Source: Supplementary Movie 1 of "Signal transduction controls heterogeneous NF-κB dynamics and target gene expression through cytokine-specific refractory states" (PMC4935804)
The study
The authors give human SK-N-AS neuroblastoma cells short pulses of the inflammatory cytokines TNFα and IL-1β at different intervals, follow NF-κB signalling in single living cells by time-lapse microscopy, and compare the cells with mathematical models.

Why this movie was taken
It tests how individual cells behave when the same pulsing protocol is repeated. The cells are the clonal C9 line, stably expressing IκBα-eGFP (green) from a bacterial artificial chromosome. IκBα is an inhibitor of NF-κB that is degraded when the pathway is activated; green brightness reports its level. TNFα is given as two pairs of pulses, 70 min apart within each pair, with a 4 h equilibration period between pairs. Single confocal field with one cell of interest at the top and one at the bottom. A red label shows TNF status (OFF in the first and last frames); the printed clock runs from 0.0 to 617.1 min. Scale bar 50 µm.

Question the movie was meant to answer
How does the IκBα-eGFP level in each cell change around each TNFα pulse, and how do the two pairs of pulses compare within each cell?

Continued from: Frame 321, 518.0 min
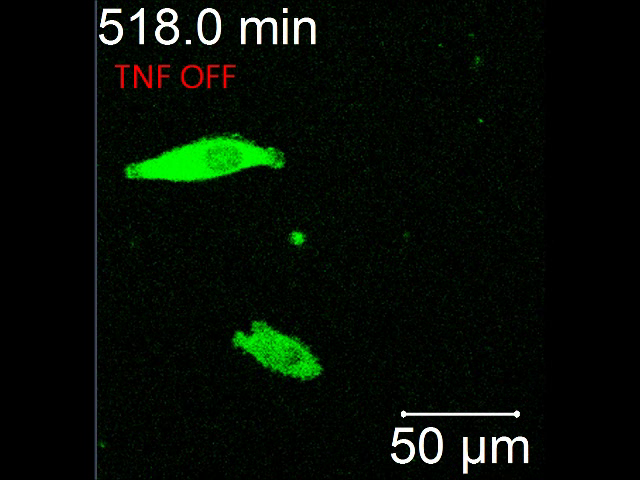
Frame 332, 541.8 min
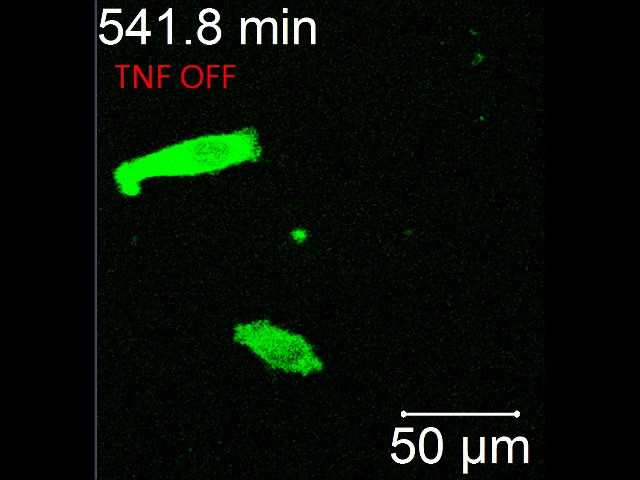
Both cells hold their IκBα-eGFP pools about two hours after the fourth pulse, much as they did at this delay after the second, so synthesis and turnover are probably near balance again. The upper cytoplasm stays saturated, which hides any further gain or small loss. Its nuclear dip blurs at 535.0 min and only partly sharpens by 541.8 min; because this coincides with abrupt shortening, a thicker cell explains it better than new nuclear entry of IκBα. The lower cell's reporter only flickers at similar size, so the slight decline I suggested at 518.0 min has not developed further.

The upper cell mainly moves. It stretches to about 75 µm by 531.6 min, then its nucleus-side process withdraws within about 3 min, shortening it to roughly 60 µm and shifting the nucleus about 6 µm toward the other end. Adhesion release and actomyosin contraction are the probable cause. The retracted end then broadens into a ragged edge, while the opposite end advances and bends into a rounded, reporter-filled lobe.

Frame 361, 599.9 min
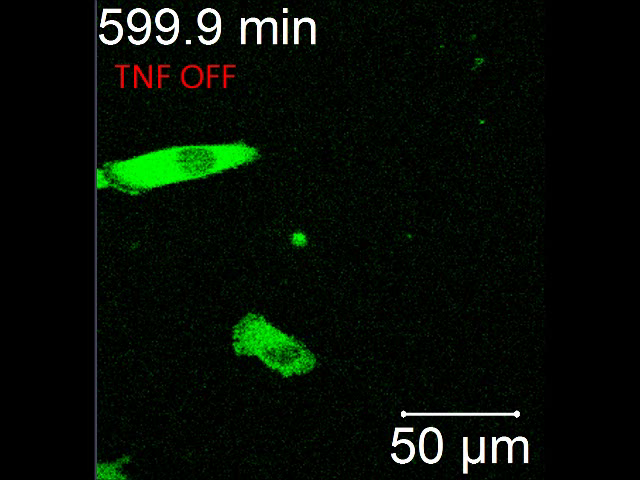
The upper cell keeps its IκBα-eGFP pool high three hours after the fourth pulse, with only a shallow decline. After pulse two its mean signal fell by about a quarter over the comparable stretch and the cytoplasm was moderate and grainy by this delay; now it falls by less than a tenth, beginning around 570 min. Much of the cytoplasm still looks saturated at 599.9 min, and the ends look less dense, perhaps because they have thinned. Induced synthesis has probably lasted longer this time, although saturation could hide an early loss. The nucleus sharpens by 552 min and then stays distinctly dim, as expected if export predominates and the earlier blur came from thickness.

The lower cell roughly holds its cytoplasmic reporter while its nucleus becomes more distinct, much as it did late after pulse two; less free IκBα may be entering the nucleus, or the optical section has shifted.

The upper cell's rounded lobe spreads into a broad edge with small protrusions, the opposite end tapers, and the nucleus follows by about 6 µm, probably reflecting adhesion at the front. The lower cell also broadens at the end farther from its nucleus.

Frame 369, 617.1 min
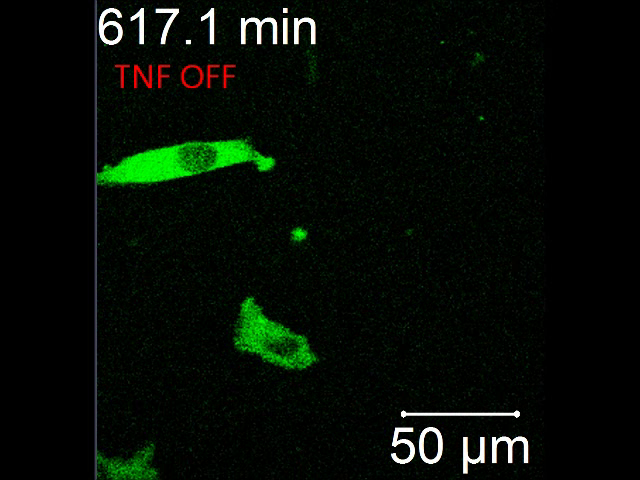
Both cells end the movie with their IκBα-eGFP pools restored, more than three hours after the fourth pulse. The upper cytoplasm stays very bright and continues its shallow decline. It turns grainier from about 610 min, but the lower cell and the particle dim in the same frames, so focus probably explains much of that step. At this delay after pulse two, the same cell had already fallen to a moderate level. The lower cell otherwise holds its reporter and its dim nucleus, as if export still predominates.

The cells remain motile. The upper cell's nucleus-side end forms small nubs, and one becomes a knob on a short neck by 617.1 min, probably a bleb or tentative protrusion, while its opposite end tapers against the field edge. The lower cell draws its broad end into a point.

Across both pairs, the upper cell answers all four pulses, whereas the lower cell clearly answers only the first of each pair. Cell-specific desensitisation that 4 h relieves fits best. The lower cell's accumulation pauses around both second pulses before resuming, however, so a weak response masked by synthesis is not excluded, and two cells are a small sample.

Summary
IκBα holds NF-κB inactive in the cytoplasm. TNFα normally activates IKK, which marks IκBα for proteasomal destruction, and freed NF-κB then induces new IκBα. The movie shows only the reporter's loss and return; IKK and NF-κB are unseen. Both cells began with intact pools. After pulse one (33.5 min), both lost reporter by 40.5 min, and the upper cell nearly emptied at 44-57 min and was nearly refilled by 87 min, while the lower cell recovered modestly. After pulse two (about 106 min), only the upper cell clearly lost reporter (119 min); it began to refill near 147 min and peaked by about 192 min. During equilibration its pool fell to a moderate level (256-310 min), then partly recovered before pulse three (347.2 min). Pulse three depleted both cells by 354.6 min, and the upper cell rebounded by 398.4 min. Pulse four (about 420 min) again depleted only the upper cell, which was faintest near 457-464 min and largely saturated by about 508 min. Both pools stayed high to 617.1 min, with a shallow late decline in the upper cell.

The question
The upper cell loses and rebuilds IκBα-eGFP after all four pulses, whereas the lower cell clearly loses it only after pulses one and three (40.5, 354.6 min), with nearly the same fractional loss each time: about three quarters and 70% in the upper cell, a little over and about half in the lower. Around pulses two and four the lower cell shows no net loss; its rise pauses for about 20 min and then resumes (from about 126 and 437 min). Each cell thus repeats its own pattern across pairs, suggesting cell-specific desensitisation that 4 h relieves, in line with the 60-100 min refractory range reported for TNF in other cells [PMC5572400]. In the upper cell the second pulses of both pairs leave similar, shallower troughs and slower refills (about 66 and 69 min to a fixed brightness, against 53 and 51 min after the first pulses). The repeat is not exact: loss is slower after pulse four than after pulse two, and the later decline is smaller. The movie answers the question clearly for the presence or absence of net loss, but only partly for amplitudes, because of saturation, focus and shape changes. It cannot separate refractoriness from degradation masked by synthesis, and two cells cannot establish how general this is.

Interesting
1. The upper cell appears to respond late to the second pulse of each pair, retaining abundant reporter at 109.1 and 426.5 min. IKK may be only partly reset, ongoing synthesis may offset degradation, or a fuller, saturated pool may hide the early fall. Confidence in the lag is moderate, and its cause is open. Lower-gain imaging, cycloheximide chases and IKK activity assays at matched times would separate these.

2. The upper cell's reporter falls and partly rises again without TNFα (about 210-347 min); after pulse four there is only a shallow decline before the movie ends. This could be a damped NF-κB oscillation or altered cell thickness, since much of the rise accompanies stretching. Confidence is low; z-stacks with a volume marker and labelled p65 would test it.

3. The upper cell contracts around all four pulses and re-extends afterwards: from about 128 µm to a compact body of about 30 µm after pulse one, 48 to 37 µm around pulse two, 90 to 44 µm after pulse three and 55 to 41 µm around pulse four. TNFα might promote contraction, but shortening around pulse two begins in both cells as the pulse is first marked, so fluid exchange could do the same; fading of thin processes may exaggerate the first and third. Confidence that the contraction is tied to the pulses is moderate, and low for TNFα as its cause; mock medium pulses, IKK inhibition and Rho-kinase inhibition would help.

